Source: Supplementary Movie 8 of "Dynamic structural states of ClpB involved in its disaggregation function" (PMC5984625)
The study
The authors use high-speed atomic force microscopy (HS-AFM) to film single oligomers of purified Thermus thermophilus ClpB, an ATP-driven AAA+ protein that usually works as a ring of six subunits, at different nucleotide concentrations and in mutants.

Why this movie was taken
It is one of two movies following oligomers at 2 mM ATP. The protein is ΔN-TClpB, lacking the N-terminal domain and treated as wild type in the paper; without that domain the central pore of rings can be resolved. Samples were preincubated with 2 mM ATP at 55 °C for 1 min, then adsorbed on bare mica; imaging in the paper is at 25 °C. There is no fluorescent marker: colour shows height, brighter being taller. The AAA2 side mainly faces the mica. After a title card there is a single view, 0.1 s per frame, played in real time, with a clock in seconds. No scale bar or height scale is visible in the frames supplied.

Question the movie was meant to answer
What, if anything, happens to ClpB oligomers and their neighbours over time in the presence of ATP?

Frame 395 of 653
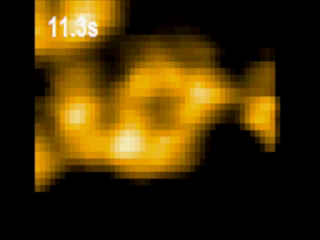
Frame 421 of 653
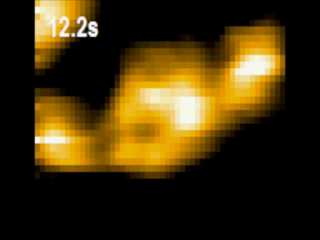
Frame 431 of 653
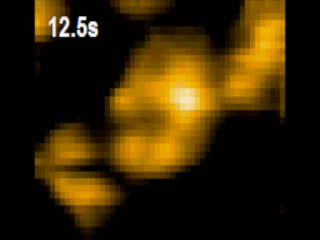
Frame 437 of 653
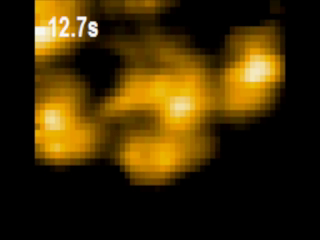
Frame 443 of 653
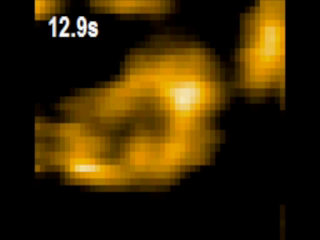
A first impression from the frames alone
Several abortive dockings come before one stable incorporation, as if the incoming piece must find the right fit. Seen: the mass joins the ring through tall protein at 11.3 s, lies between the free ends of the opened C in an elongated loop at 12.9 s, and abuts it again at 14.4 to 15.2 s. Most strong contacts are lost within about 0.1 to 0.2 s. The loop of 12.9 s is longer than the original ring and reverts to an open C at 13.1 s. Only the 16.1 to 16.2 s event leaves a lasting full-sized ring. Contact at 11.3 s was made against a closed wall, while the 12.9 s attempt used an open gap and still failed. Inference: an open gap is necessary but not sufficient. Successful capture probably also needs the right orientation, face or nucleotide state of both edges, which would be a trial-and-error step that bulk exchange rates hide.

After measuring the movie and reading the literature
Loose protein lingers five seconds beside shrunken ring
In one filmed event, the outline of a ClpB ring shortened by about one subunit's width, loose protein stayed in fluctuating contact with it for about five seconds, and the ring then became full-sized again, but separate failed docking attempts could not be told apart from continuous jostling.

The first reader saw loose protein fail several times to join a reduced ClpB ring, then succeed at 16.2 s, and proposed trial-and-error fitting. There is one such episode with one recovery. The tests the idea needs either came out against it or cannot be run here.

Against it first. If docking were a series of attempts, contact should switch on and off. The bridge between ring and mass instead stays at or above 0.13 of the colour scale in 50 of 50 scans (mean 0.32, versus 0.04 before). Its heights form one population, and the attempt count is 5 to 9 depending on threshold. Mean contact runs are slightly longer than in shuffled scans, but longest runs are not. An open gap does not raise the bridge (0.23 in 12 open-gap scans, 0.32 otherwise). Success rate, orientation and nucleotide state cannot be tested with one recovery and no readout.

What is seen. The ring's ridge contour is about 35 nm, falls to 30.0±2.6 nm at 11.0-15.9 s and returns to 34.75±1.6 nm. The deficit is close to one subunit, but this is inference: ring area equals that of the first 7.7 s and summed brightness is higher than then, because the picture brightens midway. Protein lies beside the ring almost throughout. The elongated loop appears in four consecutive scans, 12.8-13.1 s, three of them with streaks or jumps.

What is untested. The source of the completing piece is unknown: right-side signal rises with the episode and vanishes at recovery, while left-side signal does not fall. The right-hand mass also gains weaker bridges, so tip broadening and motion contribute. The 16.1 s scan breaks mid-line, so joining was not captured. Retrace images are unavailable.

Other movies. Failed docking repeats in 0 of 1 other exchange movie: in Movie 7 the released half reaches a neighbour within ~0.3 s and stays. Movies 4 and 5, sampled sparsely, show no transfer; Movie 6 is too coarse.

Literature. The nearest paper opened is the source, which states only that disassembly and reshuffling were seen in Movies 7 and 8. Figs 1, 2 and 5 show no such event; supplementary figures were not viewed. KaiC work infers hexamer splitting in bulk.

Verdict: one already published shuffling event, with an unreported five-second contact phase. A weakly held piece jostling beside a ring about one subunit short is the best account (55%); trial-and-error selection is about 10%.

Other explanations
(a) Trial-and-error docking with a gap necessary but not sufficient (about 10%). Tests it needs: docking lifetimes in two populations, success against gap state over many events, orientation and nucleotide state. Lifetimes: came out against (unimodal heights, threshold-dependent count). Gap state: came out against a simple positive link (bridge median 0.23 in 12 open-gap scans, 0.32 in the others; Spearman 0.23 between bridge and left-wall height, p=0.11). Success rate, orientation and nucleotide: cannot be tested with 1 recovery and no readout. For: one lasting change after ~5 s of contact; loop reverts; mean runs slightly longer than chance.
(b) Bridges mostly from tip broadening, low-pass filtering and motion within a scan (about 25% as main cause). For: streaks or breaks at 10.9, 12.0, 12.8, 13.0, 13.1, 16.0, 16.1 s; the right-hand mass also gains a bridge (0.21±0.12 vs 0.05±0.07; above its baseline maximum in 34% of scans). Against: four-scan loop and contour change. Retrace images, which would decide, are not available.
(c) Tip or contrast change, or double tip, explains the whole episode (about 10%). For: brightness and both side masses change at 10.9 s; area and signal disagree with contour. Against: the left mass moves widely relative to a nearly fixed ring, unlike a constant-offset ghost.

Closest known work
Nearest, opened: PMC5984625, the source; same movie, reports reshuffling. Left as new: the ~5 s continuous contact phase and its contour deficit, in 1 event. 
PMC11957059, KaiC-CI shuffling preprint (opened, passages): hexamers stochastically split into two oligomers after hydrolysis; ATPase needed; bulk chromatography and models, different protein; no docking attempts in passages read. 
PMC8376356 (opened, passages): 3D models of open, spiral and closed ClpB from the same HS-AFM data; no exchange result in passages read. 
PMC13640644, Hsp104 preprint (not opened, abstract opening): stochastic interface states during translocation, not subunit joining. 
PMC5684232 (not opened, abstract opening): HS-AFM of proteasome alpha7 disassembly; same method, different system. 
Six searches gave no paper on repeated failed docking of ClpB subunits; titles and abstracts of open papers only.

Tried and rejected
Two-population (docked/undocked) model of bridge height: one population preferred. Discrete dwell times: threshold-dependent; mean run slightly above shuffled, longest run not. Gap dependence: no positive link shown. Ring area and brightness sum as measures of subunit loss: area matches the early ring and signal exceeds it, confounded by brightening. Mass balance: edges clipped, and right-hand rather than left-hand signal drops at recovery. Ring edge positions to decide the side of joining: medians shift by about 1 nm or less and the watershed sometimes merges ring and mass. Constant-offset ghost: not consistent with the moving mass. Contour is unreliable in split or streaked scans (7 of 50 exceed 33 nm in the episode).

